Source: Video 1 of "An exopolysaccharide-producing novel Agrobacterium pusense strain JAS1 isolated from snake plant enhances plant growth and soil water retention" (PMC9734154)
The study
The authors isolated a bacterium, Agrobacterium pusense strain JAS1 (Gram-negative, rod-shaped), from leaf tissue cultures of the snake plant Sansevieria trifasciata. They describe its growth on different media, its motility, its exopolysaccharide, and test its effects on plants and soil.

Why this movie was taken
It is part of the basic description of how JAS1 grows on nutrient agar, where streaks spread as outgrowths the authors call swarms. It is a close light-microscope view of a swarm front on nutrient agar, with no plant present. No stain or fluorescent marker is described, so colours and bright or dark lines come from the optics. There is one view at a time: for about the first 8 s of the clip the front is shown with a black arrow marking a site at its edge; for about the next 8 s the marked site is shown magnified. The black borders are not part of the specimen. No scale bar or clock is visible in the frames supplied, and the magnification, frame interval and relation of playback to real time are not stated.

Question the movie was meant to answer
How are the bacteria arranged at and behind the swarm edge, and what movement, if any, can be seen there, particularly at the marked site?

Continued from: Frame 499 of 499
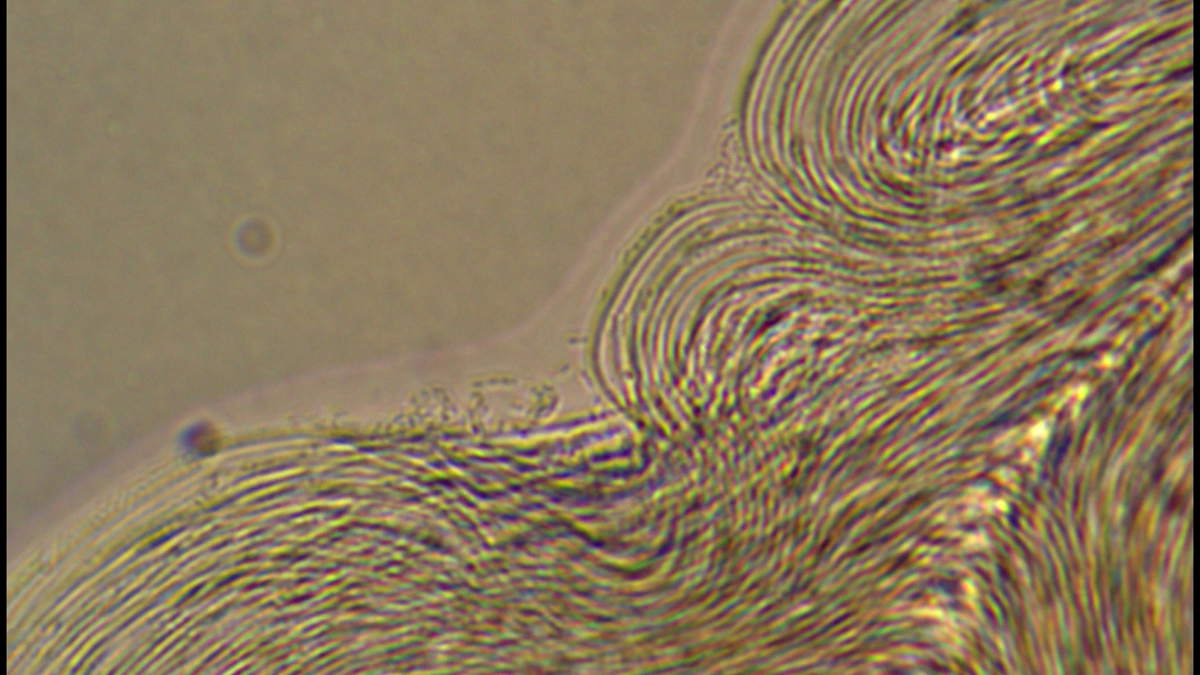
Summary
At this JAS1 colony edge, rod-shaped bacteria are packed into long, nearly parallel strands that loop around rounded lobes and run along the margin. A fold-like seam separates them from a coarser, probably multilayered region. A pale rim, perhaps fluid or exopolysaccharide, lies ahead of the cells. The magnified view (about 8–16 s of playback) replays the first view (about 0–8 s) enlarged about twofold, so each event is seen twice but happened once. The large lobes, seam and rim hold still throughout. The strands' curves fit earlier growth and buckling under confinement, but neither is seen directly.

Movement is concentrated at the marked notch, in three forms. Loose cells in the rim rearrange: a beaded row reaches across to a hooked group at about 3–4 s (11–12 s in the replay), making a loop that soon reopens. Packed cells in the sharply bent corner just behind the notch shift along their strands, and the strand nearest the edge gains a kink by about 4 s that lasts. From about 5.5 s (13.5 s), a single cell travels some five cell lengths along the small lobe's margin, fast at first and then slowing, and by the end another lies free beside the hook.

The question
The movie answers this largely. Arrangement is clear: ordered, looping strands form the edge, sharply bent strands lie where lobes meet, and coarser, less resolved packing lies behind the seam (frames 1 and 251). Movement is local: slight rearrangement of linked loose cells, slow slipping in the packed corner (frames 70 to 136, and 314 to 382), and displacement of one or two single cells (frames 177 to 250, and 427 to 499). There is no collective streaming or advance of the front. The authors describe freely moving bacteria at this site and, in their second movie, swimming by cells dislodged from a swarm. Here Brownian motion could explain the jostling. The margin cell's path fits slow swimming or local flow better, but the images refresh in steps and carry no time scale, so speeds are rough. The captioned "new swarm formation" is not shown.

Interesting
First, single cells move along the lobe's margin or come free, yet stay inside the rim, while neighbouring rows hold together. I am sure of the displacement, unsure whether flagella or flow drives it. Tracking cells and tracer beads in wild type, flagellar and exopolysaccharide mutants, and killed cells, would separate these causes. In the related Sinorhizobium meliloti, swarming needs both flagella and exopolysaccharide (PMC3418255).

Second, packed cells yield only at the sharp bend behind the notch, while strands elsewhere loop back at the margin with few visible free ends. Growing chains of Bacillus form similar folding loops at colony edges (PMC4403855) and buckle under local stress (PMC6533293), so bends may be weak points where files slip or shed cells. The local yielding is clear, but its cause is a guess. Hours-long timed imaging with membrane dye would show whether cells are chained and whether such a corner becomes a new lobe.

Third, the rim is smoother than the cell edge and widens across the notch, as a surface-tension-bounded liquid or soft gel might. I am confident of the shape but not the composition, and optics may contribute. Lectin staining, tracer beads and varied agar wetness would test whether it is polymer or fluid, and whether it guides spreading.

